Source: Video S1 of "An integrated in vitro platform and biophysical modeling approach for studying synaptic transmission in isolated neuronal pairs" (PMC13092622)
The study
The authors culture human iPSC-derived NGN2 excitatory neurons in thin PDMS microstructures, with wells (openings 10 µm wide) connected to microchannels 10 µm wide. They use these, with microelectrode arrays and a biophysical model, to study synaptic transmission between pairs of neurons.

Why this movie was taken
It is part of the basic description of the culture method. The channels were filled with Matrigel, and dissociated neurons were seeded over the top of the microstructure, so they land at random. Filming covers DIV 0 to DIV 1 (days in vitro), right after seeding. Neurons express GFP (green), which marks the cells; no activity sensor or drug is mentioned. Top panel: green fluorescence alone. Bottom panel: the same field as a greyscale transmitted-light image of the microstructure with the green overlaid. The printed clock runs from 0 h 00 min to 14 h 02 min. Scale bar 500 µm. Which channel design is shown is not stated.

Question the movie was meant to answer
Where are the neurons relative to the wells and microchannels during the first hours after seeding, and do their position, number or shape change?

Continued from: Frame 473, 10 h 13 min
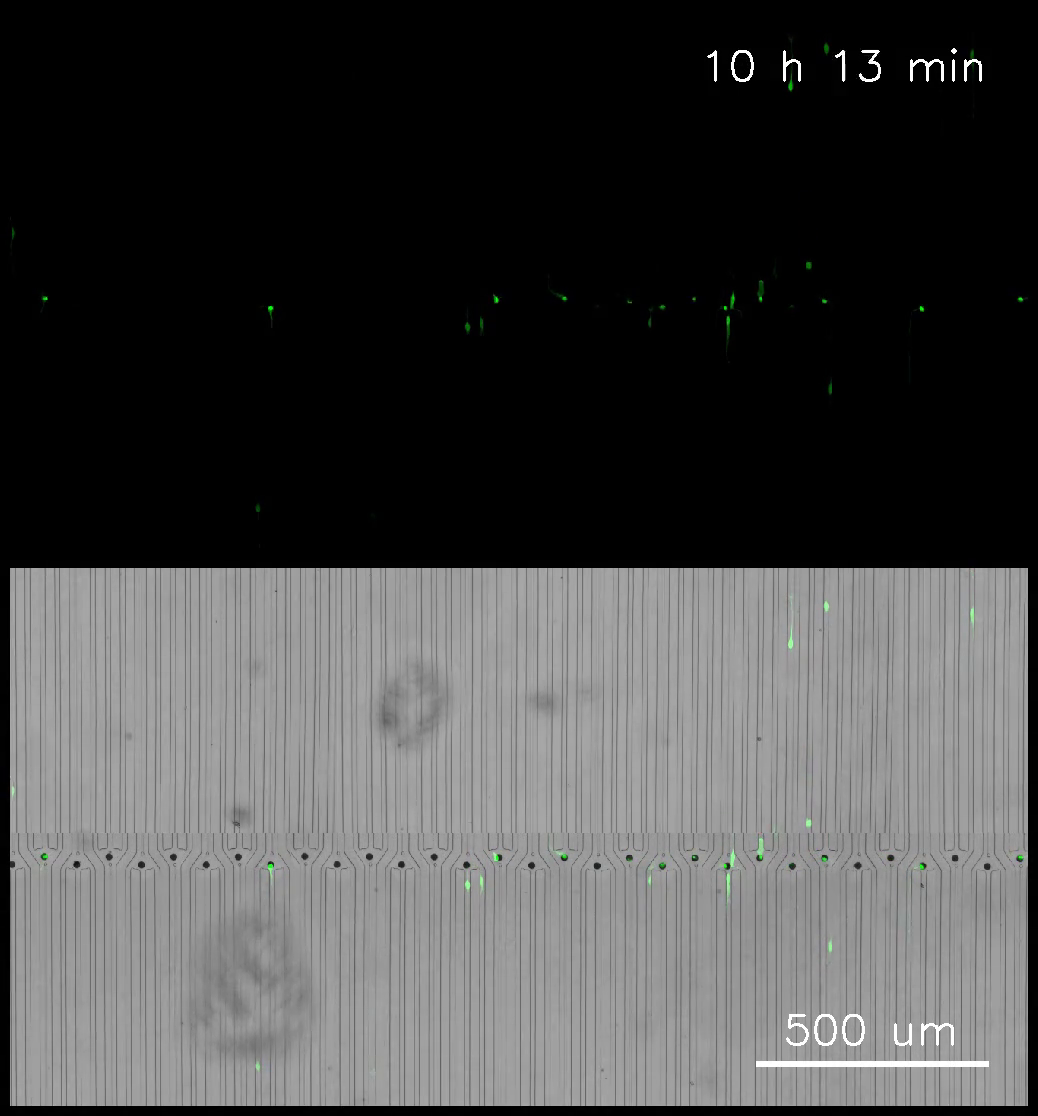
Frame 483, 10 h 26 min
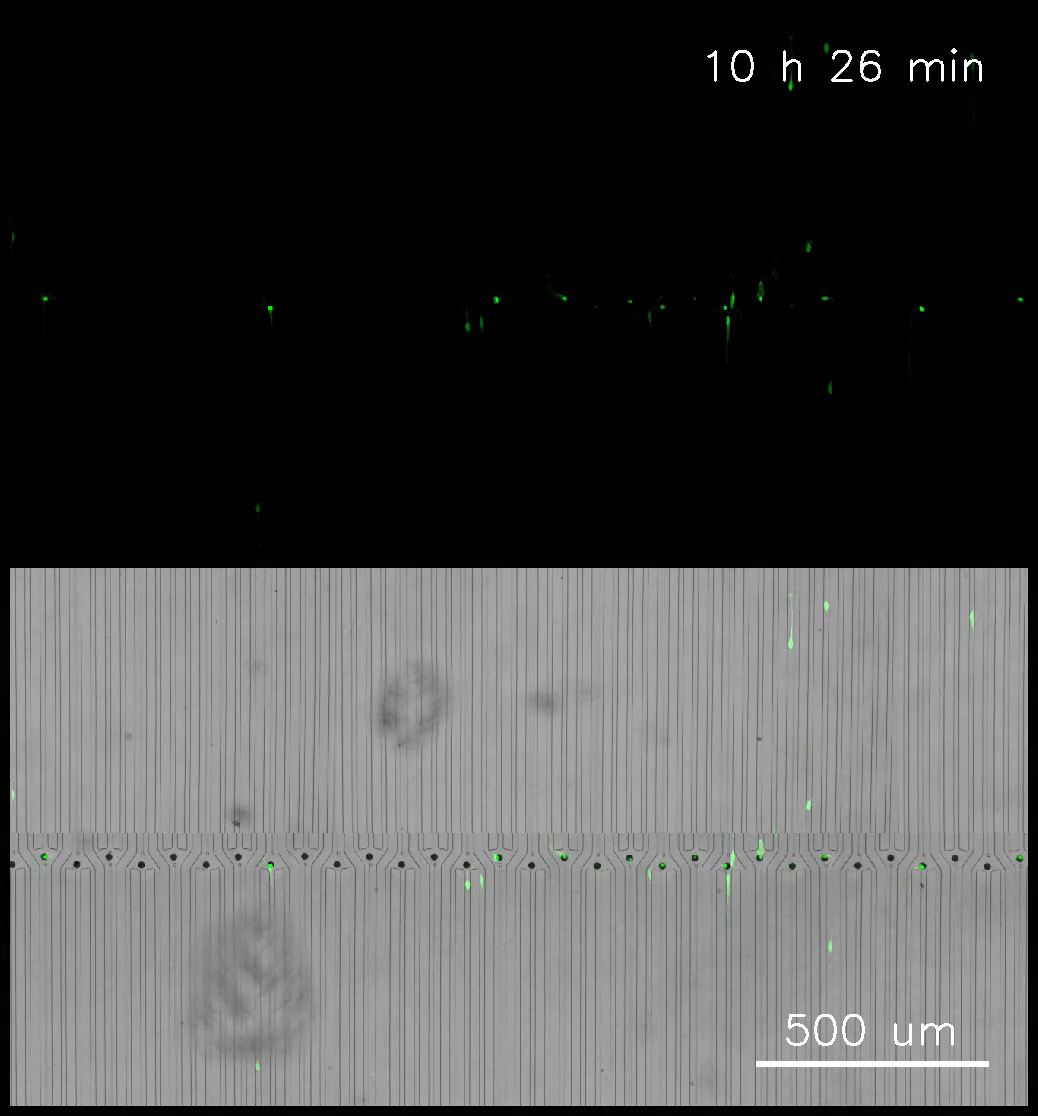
The runner of the divided pair ends its hold of more than an hour and turns around again, so its stop short of the well junction was another pause. It stays put until about 10 h 16 min, then travels roughly 37 µm back out along its straight channel at 3–4 µm per minute. Its GFP-filled body becomes slightly more elongated and irregular, suggesting renewed protrusion at the cortex, but no long leading process is resolved. Probably its actomyosin repolarized. Because it can stop, restart and reverse in the same walled channel, the walls set the axis of movement but not its timing or direction.

In the well the pair once shared, the resident neuron, which had retreated from a channel mouth, now extends a short process sideways from the well, renewing its exploration. The distant neuron with the outward process holds its soma; the faint shaft is unchanged, while its GFP-filled outer end becomes slightly brighter, probably a growth cone spreading at a fixed position. Most other somata hold position.

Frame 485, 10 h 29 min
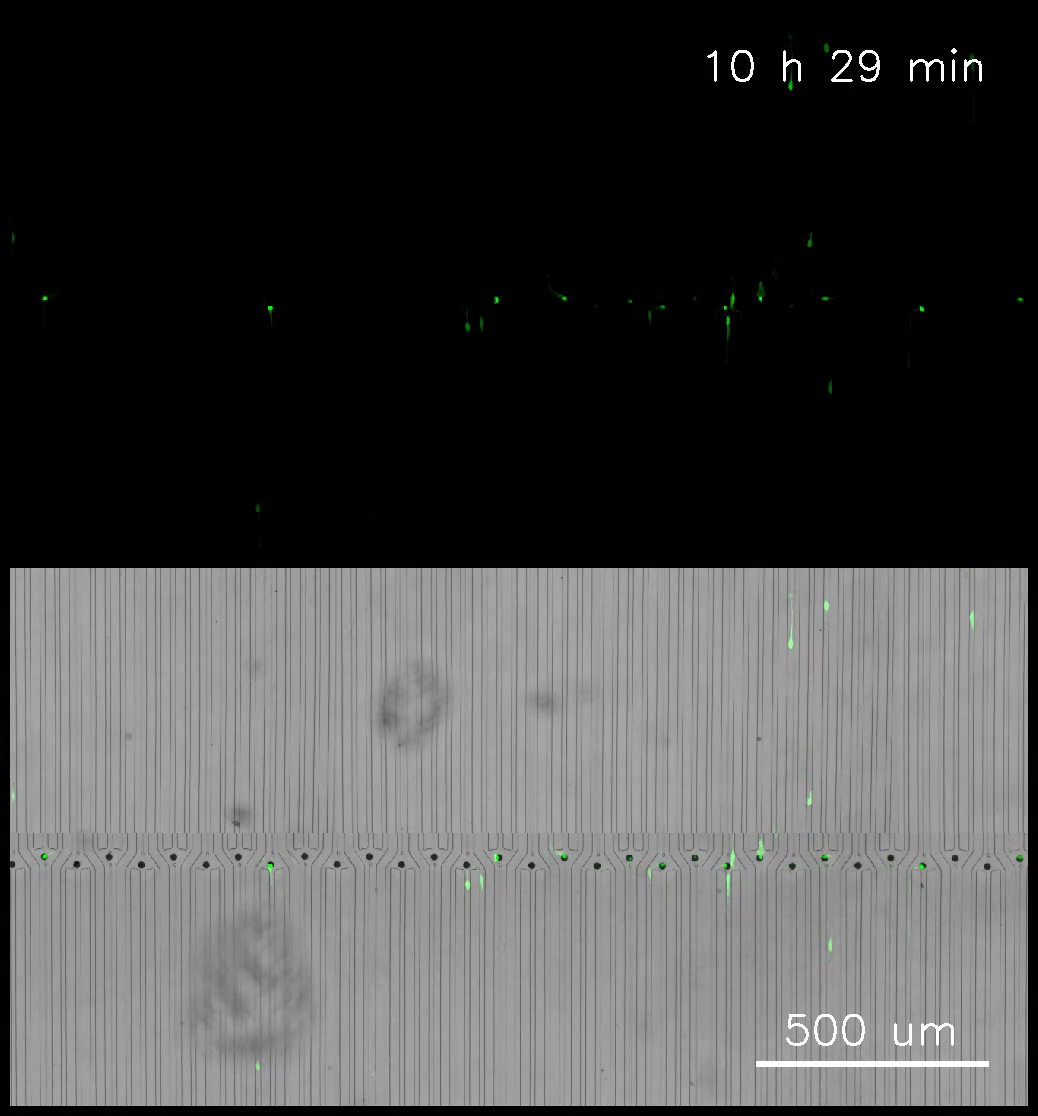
The runner of the divided pair keeps heading back out along its straight channel, and its body is now polarizing in that direction. Its GFP-filled front reaches roughly 15–20 µm farther out, while the rear follows by only about 10 µm. The irregular body therefore becomes an elongated teardrop with a short, tapered outward end. The main cell mass moves at about 4 µm per minute, as in the previous run or slightly faster. Actin-driven protrusion at the front is probably running ahead of actomyosin contraction at the rear. I have considered bleb-like motility for this cell, but the tapered front shows that it can also form a leading protrusion, so it may switch between modes. Stretching during a local push is still possible.

Its former partner, the neurons at the wells and the distant neuron with the outward process show no clear advance. That neuron's bright tip and thin shaft both persist, so its outward process is neither growing nor withdrawing on this scale.

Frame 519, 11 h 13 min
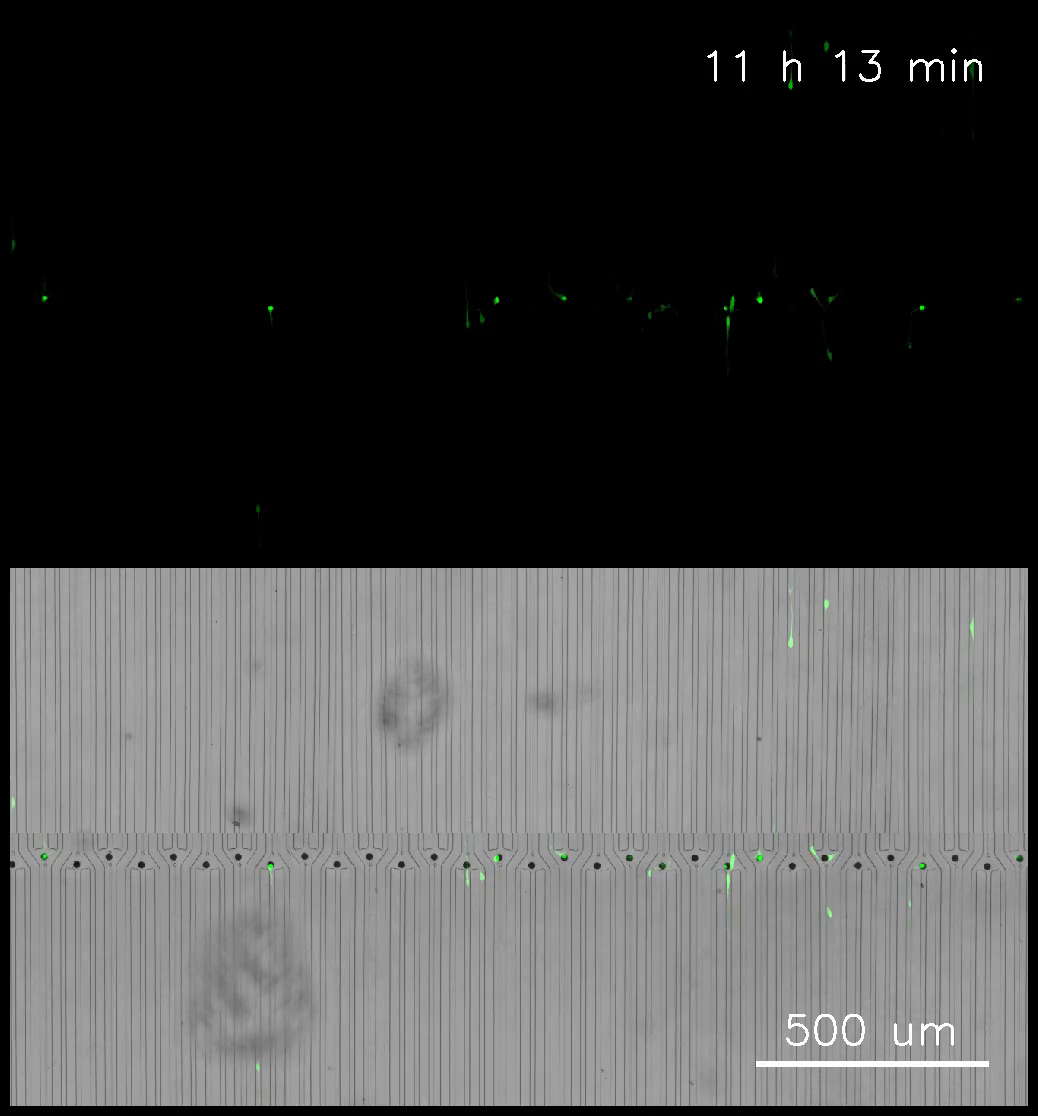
All three neurons of the formerly shared well are converging on it. The runner's outward run lasted only until about 10 h 34 min. It then reverses and covers well over 100 µm inward, at about 4 µm per minute at its fastest, before slowing to about 2 µm per minute in the branched region, where it enters a channel mouth with an elongated body. Its former partner, long still, returns about 70 µm at roughly 1–2 µm per minute behind a thin process reaching the well, as expected for nucleokinesis. The resident shifts from the opening to beside it. Attraction is possible, but shared channels also bring cells back by geometry; overlapping GFP does not establish contact.

A neuron in a nearby well withdraws its broad protrusion within about 20 minutes. The neuron that had drawn in its long process now grows one on the opposite side, toward its well, probably repolarizing. The thin neurite from the well-resident neuron is withdrawing again: since about 10 h 52 min its bright tip has come back roughly 80 µm, near 4 µm per minute. The entering neuron keeps creeping inward near 0.6 µm per minute.

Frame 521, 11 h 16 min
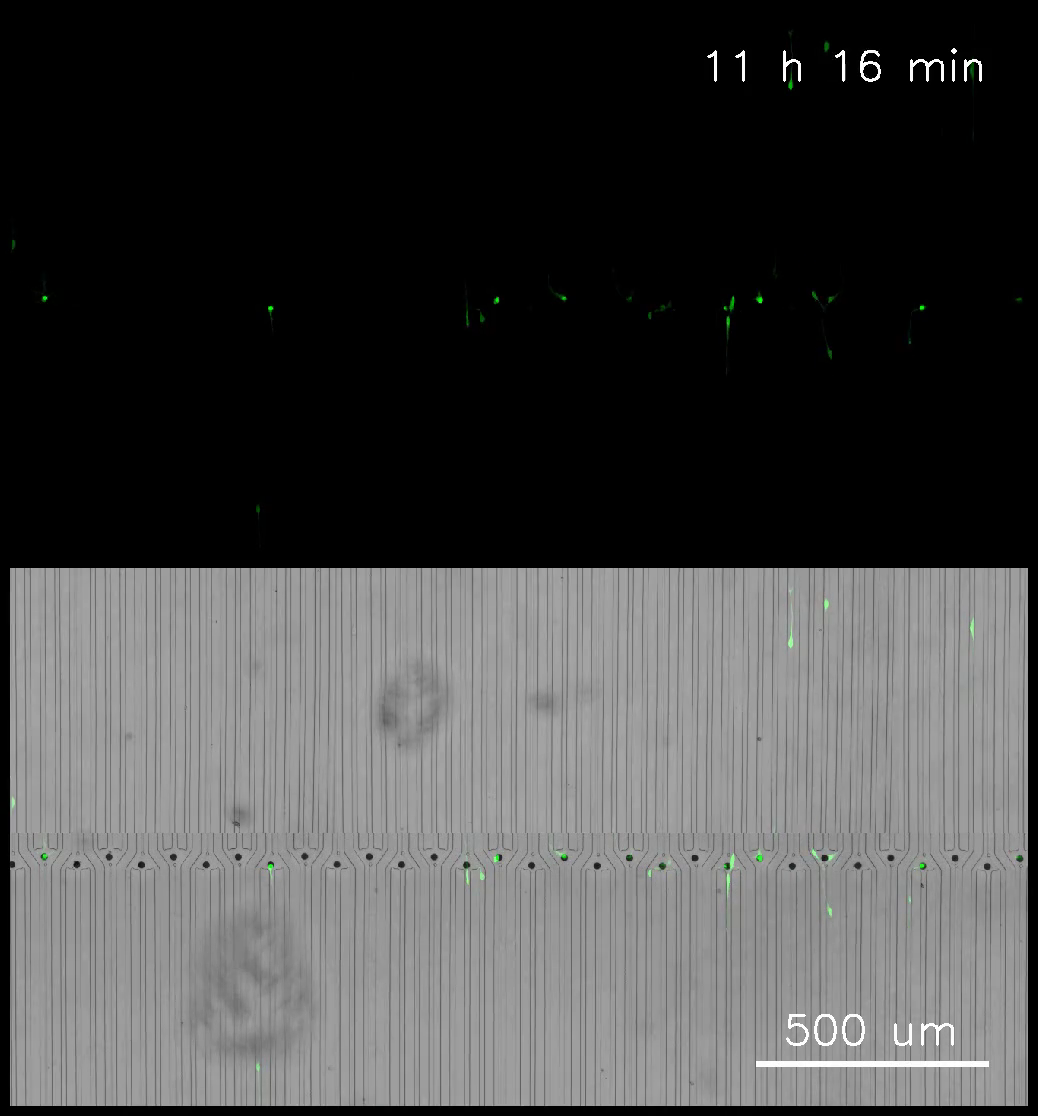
The three neurons of the formerly shared well are still converging on it. The runner moves about 7 µm down its channel mouth toward the opening, or nearly 3 µm per minute, its body still elongated behind a thin process. Its former partner comes about 5 µm nearer along the opposite channel at roughly 2 µm per minute, while the resident stays beside the opening. Both moving cells now travel at ordinary nucleokinesis pace behind visible processes. Thin GFP-filled processes between the three look a little more continuous, so they are probably exploring the same junction, but crossing processes would look the same as contact.

The thin neurite of the other well-resident neuron keeps withdrawing. Its bright tip comes roughly 10 µm closer to its well, about 4 µm per minute, while the soma stays fixed. That supports retraction, probably with actomyosin pulling after the tip loosens from the Matrigel, although cytoplasm moving back along a thin remaining shaft is possible. The neuron with the new well-facing process also shifts its soma by several micrometres toward that well. The entering neuron shows no resolvable advance, as expected at its slow creep.

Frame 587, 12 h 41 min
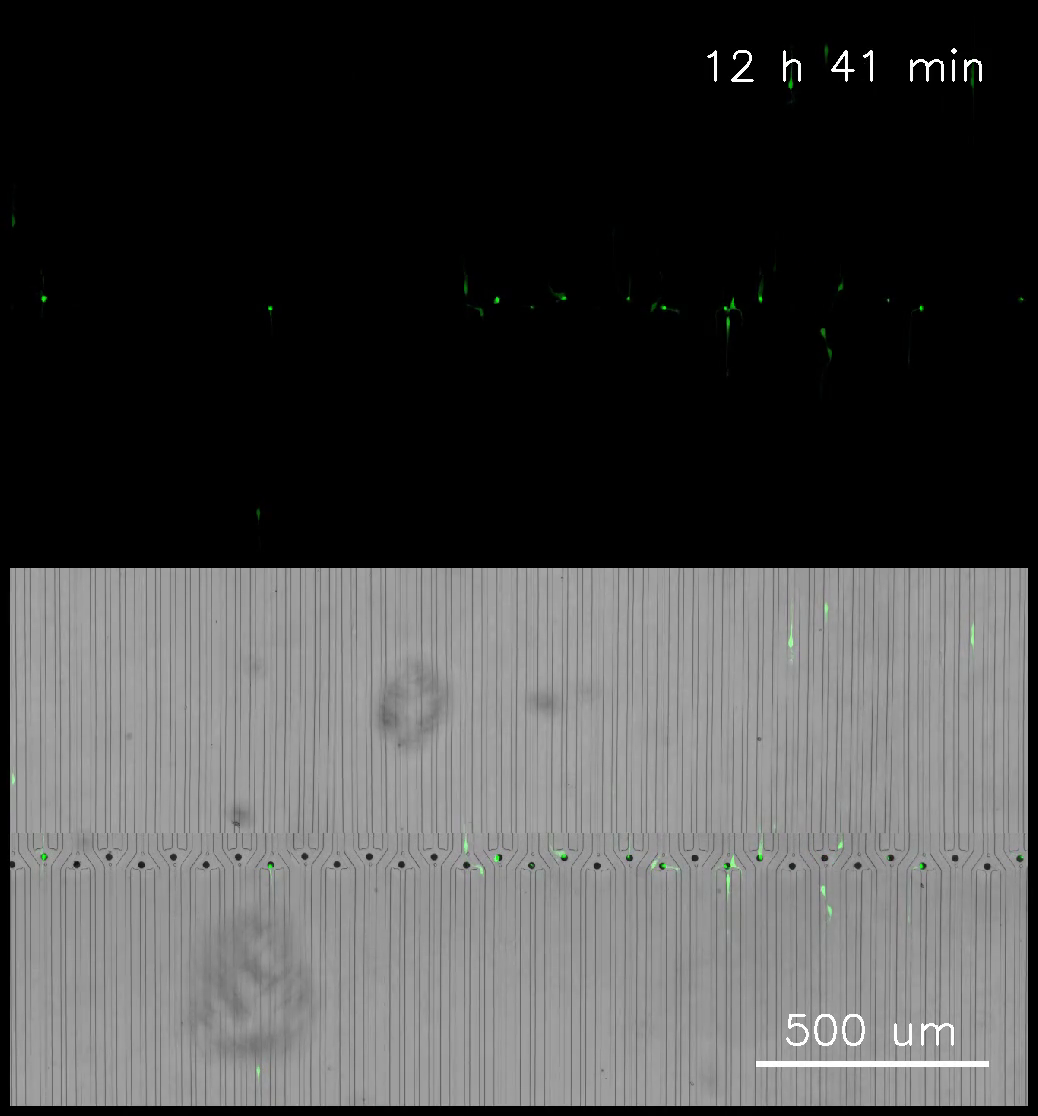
The formerly shared well is emptying again, so the convergence was a crossing rather than a settling together. Between about 11 h 16 min and 11 h 55 min the runner passes the well opening into the channel holding its former partner. It covers about 55 µm at roughly 1.4 µm per minute, with an elongated body behind a thin process, then pauses and drifts outward. This slow crossing looks like ordinary nucleokinesis, so the same cell can move with or without a clear process. The pair now sit roughly 45 µm apart, joined or crossed by thin processes, while the third neuron moves into an opposite channel mouth. The former partner drifts inward, then back to where it began, so proximity has not produced lasting attachment.

Another neuron crosses its own well, about 65 µm at just under 1 µm per minute, and one well resident sends a new process into a channel. The distant neuron's outward process shortens by about 30 µm as a well-facing one reappears, probably repolarization. The thin neurite regrows to its former reach by about noon on the clock, then shortens partly, so it is cycling rather than being lost. GFP also rises in one new well and returns to one that had lost it around 8 h.

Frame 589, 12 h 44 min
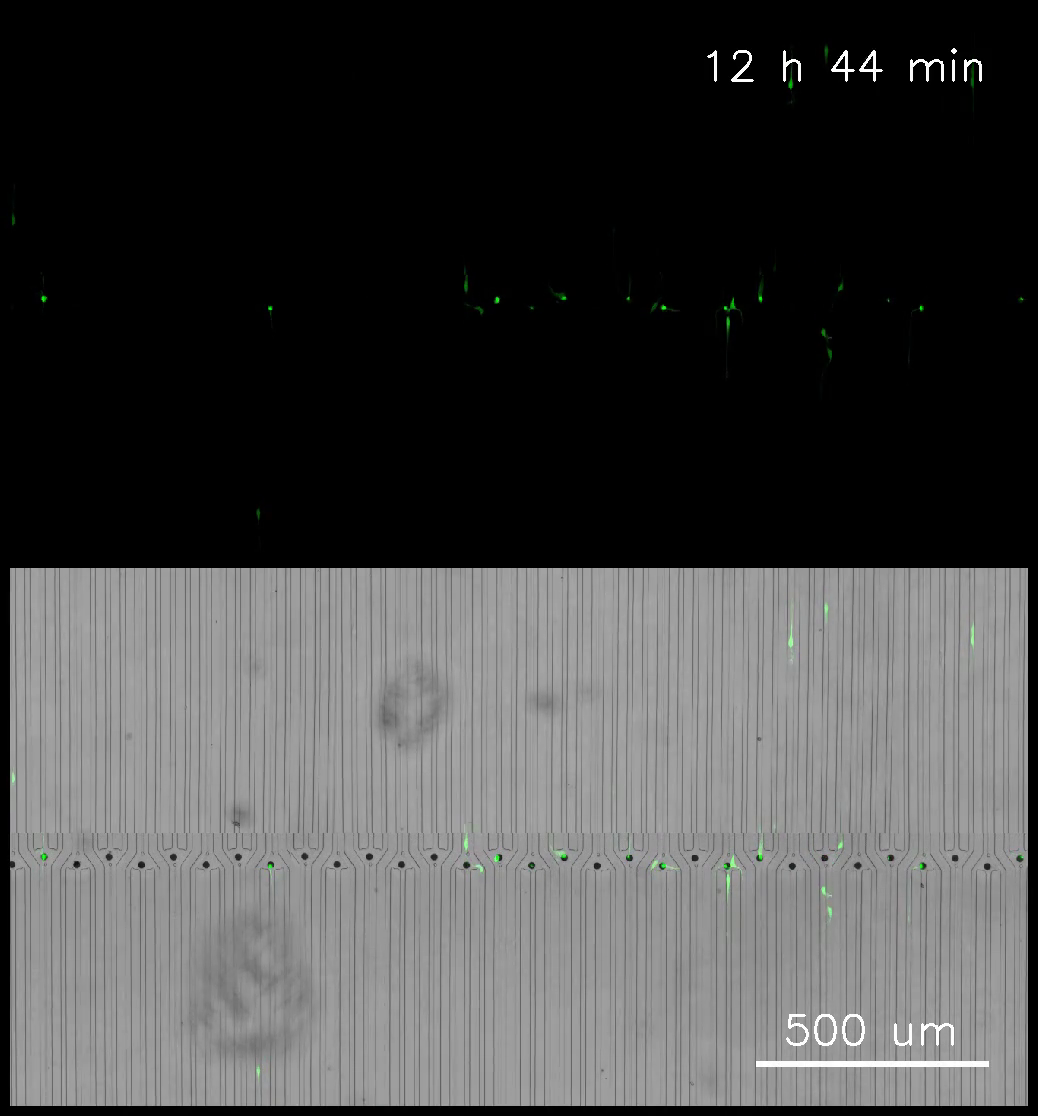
The two neurons sharing a channel are still close together, and the one nearer the well, the runner, is reshaping at its outer end instead of travelling. Its GFP-filled soma moves by no more than a few micrometres, but a short process of roughly 10 µm now bends sideways from it, toward the side where its former partner lies. Growth at 3–4 µm per minute is quick but plausible for a filopodium or small lamella driven by actin polymerization. The cell may be probing the wall or its neighbour, although existing cytoplasm swinging into view would look similar. The partner shifts outward by perhaps 2 µm, near the resolution limit, so neither attraction nor avoidance can be claimed.

The neuron that crossed its own well is still creeping outward, its soma about 4 µm farther into the channel, while GFP becomes clearer at the far tip of its process, possibly a growth cone spreading ahead of it. The other neurons show no convincing change, so the crossing neuron is the main one still moving.

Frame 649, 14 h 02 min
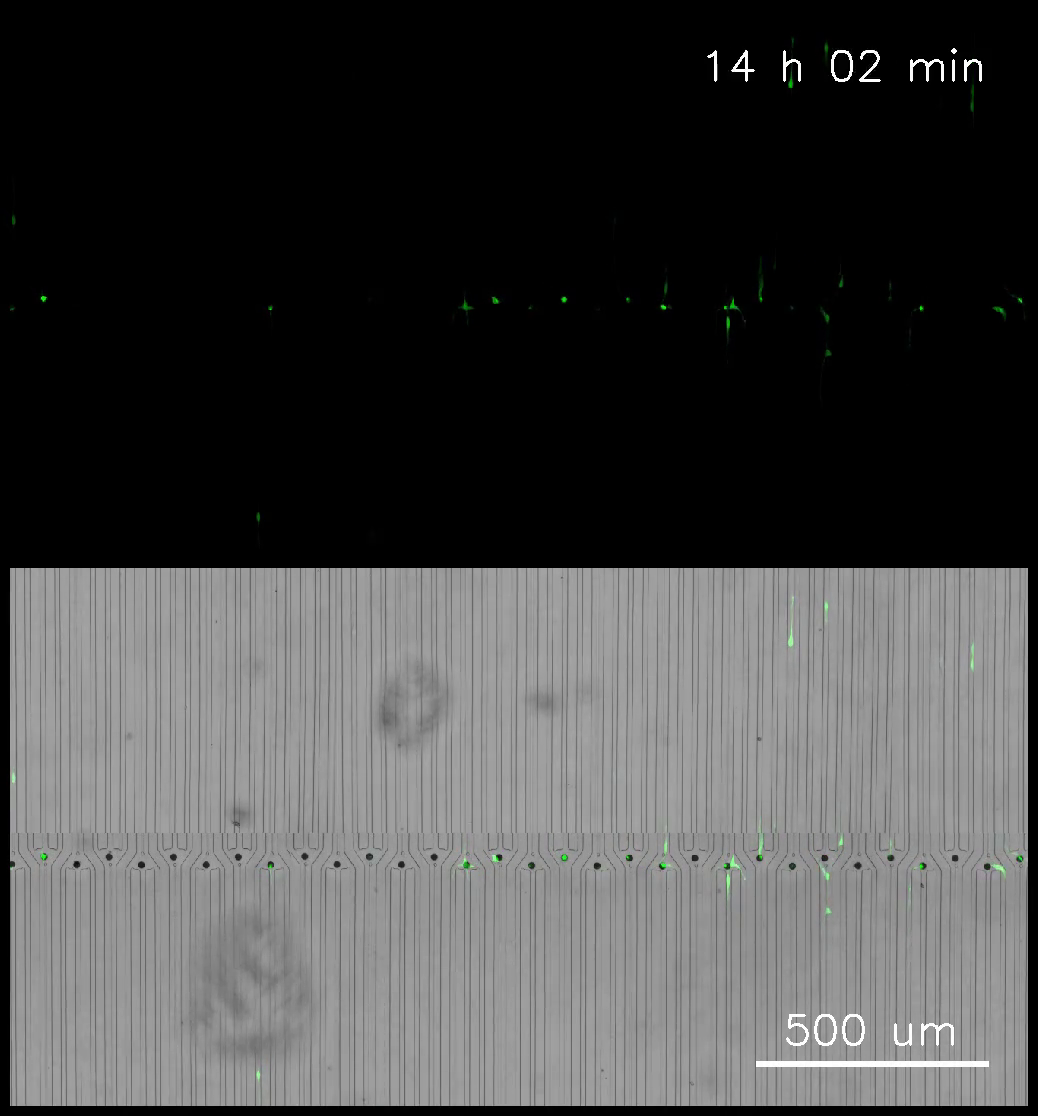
By the end of filming some neurons are still choosing routes, while several well residents have hardly moved, so landing place predicts final position for some cells only. The pair sharing a channel separates to about 75 µm. The neuron nearer the wells drifts inward and back, then after about 13 h 36 min stretches into the channel mouth, while its partner stays compact and still.

Other neurons come together. One slides back roughly 50 µm from its channel into a well just as a neighbour enters from another channel mouth. By about 13 h 25 min they overlap as one star-shaped GFP patch with processes in several exits, so the star is probably two cells, not one. At another well a neuron beside the opening passes across it and about 40 µm into the opposite channel within half an hour, while the resident stays.

The entering neuron creeps about 45 µm farther inward, near 0.6 µm per minute, its slow mode lasting for hours. GFP appears in a previously unmarked well just before 13 h, probably a cell from above, and extends into a channel mouth within the hour. The thin neurite withdraws once more, by over 100 µm. The distant neuron loses its well-facing process again soon after 13 h and regrows the outer end of the outward one, so the repolarization I inferred did not hold.

